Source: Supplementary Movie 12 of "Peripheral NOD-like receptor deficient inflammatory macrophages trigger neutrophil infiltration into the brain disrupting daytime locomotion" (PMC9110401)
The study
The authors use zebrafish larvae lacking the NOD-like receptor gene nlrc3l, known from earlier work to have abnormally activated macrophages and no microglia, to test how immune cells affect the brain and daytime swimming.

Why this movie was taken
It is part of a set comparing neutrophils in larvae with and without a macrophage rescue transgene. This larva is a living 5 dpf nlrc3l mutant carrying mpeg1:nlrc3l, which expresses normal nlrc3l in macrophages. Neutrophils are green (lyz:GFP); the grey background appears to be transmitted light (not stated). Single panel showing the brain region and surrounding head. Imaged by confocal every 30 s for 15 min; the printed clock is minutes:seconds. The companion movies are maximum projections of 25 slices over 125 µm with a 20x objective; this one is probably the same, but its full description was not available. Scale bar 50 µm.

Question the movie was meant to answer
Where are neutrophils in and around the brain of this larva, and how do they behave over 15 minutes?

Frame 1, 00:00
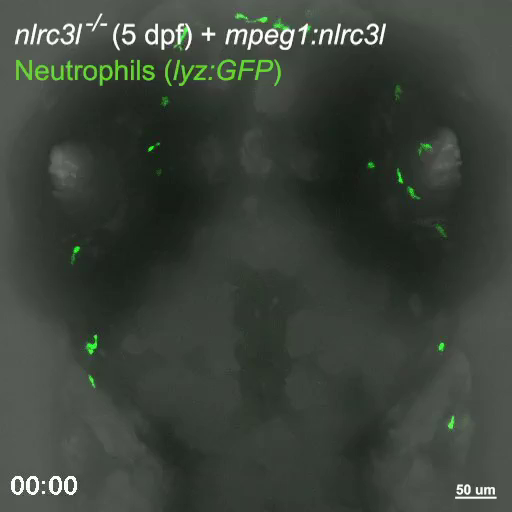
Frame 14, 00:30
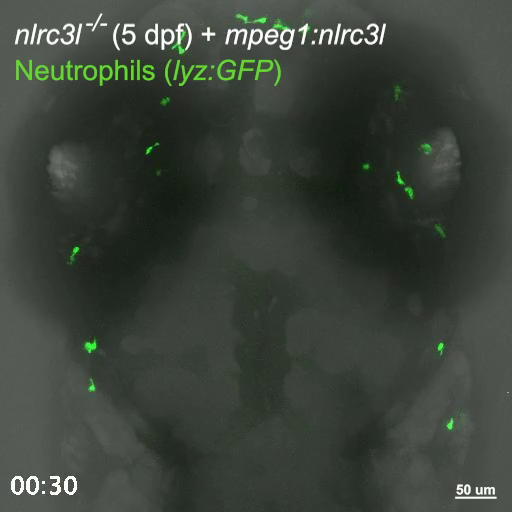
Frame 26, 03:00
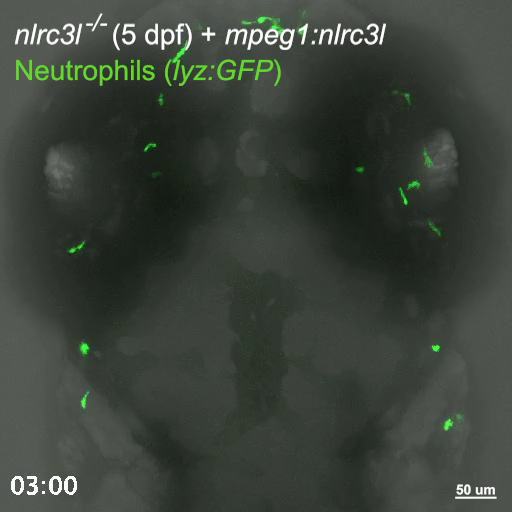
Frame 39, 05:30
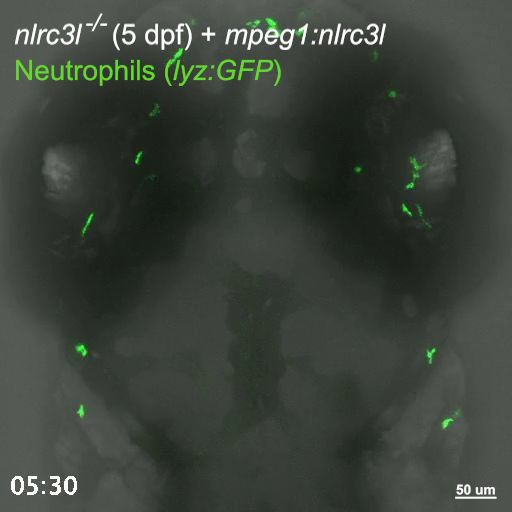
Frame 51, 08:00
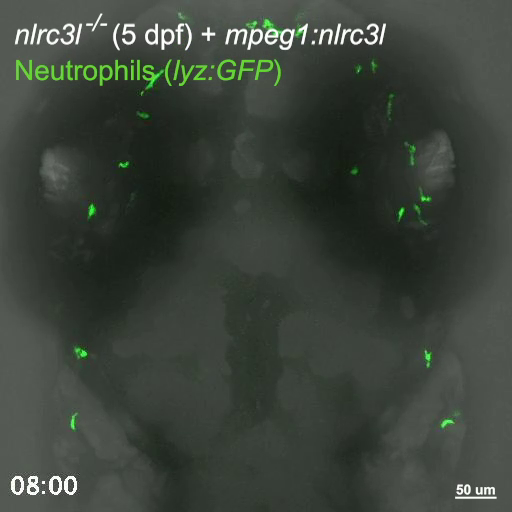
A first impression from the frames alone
Neutrophils at one eye converge on one spot beside the lens, against the notes' reading of no gathering. Seen: the rear-margin neutrophil moves snoutward while the bright inner-side neutrophil moves tailward and outward. Their separation falls from roughly 160 µm at 00:00 to near contact by about 12:00-13:30, and they stay together to 15:00. A third, dim neutrophil nearby drifts the same way and ends within about 30 µm of the pair. Two snoutward neutrophils also end closer to this spot than they began, after allowing for head drift. Rough contact-sheet tracking puts the rear cell's net travel at about 100 µm relative to the lens, as far as the persistent tailward crawler the summary singles out. The bright inner cell settles by about 11:00-11:30, before the other reaches it. Known: neutrophils can attract one another and cluster around a local cue in other settings. Inference: this may be a small, early gathering at a local cue, which the interval-by-interval notes missed because the cells arrive from opposite directions. Chance, a shared anatomical track or projection overlap could also produce it, and the meeting point was chosen after the fact. At the other eye, neighbouring cells separate rather than gather.

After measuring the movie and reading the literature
Two eye neutrophils meet beside the lens
In one eye of one macrophage-rescued mutant fish larva, one pair of crawling white blood cells moved toward each other and touched in the flattened image for the last minute and a half, but no third cell joined and other pairs touch too, so it does not show a gathering at a signal.

Untested first: the files hold a flattened projection of 125 µm of depth, no marker of attractant, damage, vessels or macrophages, and nothing after 15:00. Whether the cells physically touch, and why they met, cannot be established.

What is seen is one pair in one eye of one larva. An elongated neutrophil at the rear margin crawls snoutward for 97 µm while a bright neutrophil on the inner side moves tailward and outward by 53 µm. Corrected for lens drift, their centres close from 162 to 15 µm. Their outlines join at 13:30 and stay joined to 15:00, 1.5 minutes, because the later frames are a held image. Drift is too small to cause this.

The gathering does not hold. Neither of two further neighbours closes in on the settled bright cell: the dim cell is 32 µm away at the start and 33 at the end, and the snoutward cell goes from 61 to 74 µm. Both end nearer the rear cell, mainly because that cell moves.

The other eye is not a clean contrast: 3 of 15 tracked pairs merge in projection and two of these part again. Movie 13, a wild type with the transgene, has one pair joined for most of the movie, and Movie 9, the unrescued mutant, shows repeated contacts in a crowded eye. Movie 10 shows none, but its cells hardly move. None of these was found to have an approach from as far away.

Some measurements favour attraction. The rear cell's steps point at the other cell (mean cosine 0.95), the named pair has a rotated-heading chance of 0.002, and three pairs go from far to near against 0.82 expected, P=0.04. But the pair and thresholds were chosen after viewing, two of the three pairs share one cell, and some pair in either eye ends as close in 32% of randomisations. The two paths fall on one line, which fits a shared route but also a direct approach.

The nearest opened paper describes wound swarms around a rounded pioneer, with persistent ones growing for an hour; here there is no wound or growth. The source paper counts neutrophils and shows this larva as a still in Fig. 7b, and Supplementary Fig. 10 shows only counts and stills for a different rescue. I found no mention of such meetings.

I favour a chance meeting of wandering cells, about 75%, with attraction at about 15%.

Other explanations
(a) Attraction between the cells or to a local cue (early swarm), about 15%. For: 162 to 15 µm, cosine 0.95, P=0.002 for the named pair, P=0.04 for the pair count, and the rear cell closes on dim and snoutward cells too. Against: pair and thresholds chosen after viewing; two of the three far-to-near pairs share the rear cell; hand-read dim positions; no third cell joins the settled cell; only 1.5 min of contact.
(b) Overlap at different depths with no physical touch. The projection covers 125 µm. Depth is not recoverable; this is a sub-case of the chance meeting and I cannot put a measured number on it.
(c) Drift, eye rotation, compression or repeated frames as the cause: under 3%, too small and the cells crawl independently.
(d) Higher neutrophil motility in this larva making meetings likelier: mask overlap per 30 s 0.66 here, 0.62 in Movie 9, 0.88 in Movie 10, 0.85 in Movie 13 (drift contributes here). One larva per genotype, so no genotype claim.

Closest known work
PMC8298094 (opened at passages), nearest: zebrafish swarms around a rounded, non-motile pioneer at a wound; persistent swarms grow for at least 1 h, transient clusters are stable under 1 h. Same: a cell arrives at one that has slowed. Differs: no wound, two cells, 1.5 min, no growth, elongated rather than rounded. What is left as new is only one unreported two-cell encounter in an unwounded eye.
PMC7372224 (opened at passages): exploratory patrolling versus LTB4/Cx43 swarming at necrotic tissue. The movie is compatible with exploratory motion; no damage or calcium signal is measured.
PMC8651297 (abstract only): microglial precursors use hyaloid vessels to enter the zebrafish eye; a possible route, different cell type.
PMC2169232 (abstract only): hyaloid vessels attach to the zebrafish lens.
PMC12283074 (abstract only): photoreceptor loss does not recruit neutrophils in mouse; different question.

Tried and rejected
Drift and local tissue motion (too small). Repeated frames (only start and end holds). Automatic dim and upper tracks in a check (failed or jumped), so its 'any pair', 'triple' and mean-pair P values are discarded; net positions re-derived from checks. Collinearity as proof of a shared track: rejected, since direct approach gives it too. Contact timing by nearest-centroid splitting: inflates contact, so connected outlines are preferred, and Movie 9 pair counts are not used as numbers. Movie 10 as a negative control: cells almost immobile. Depth from brightness: not attempted.

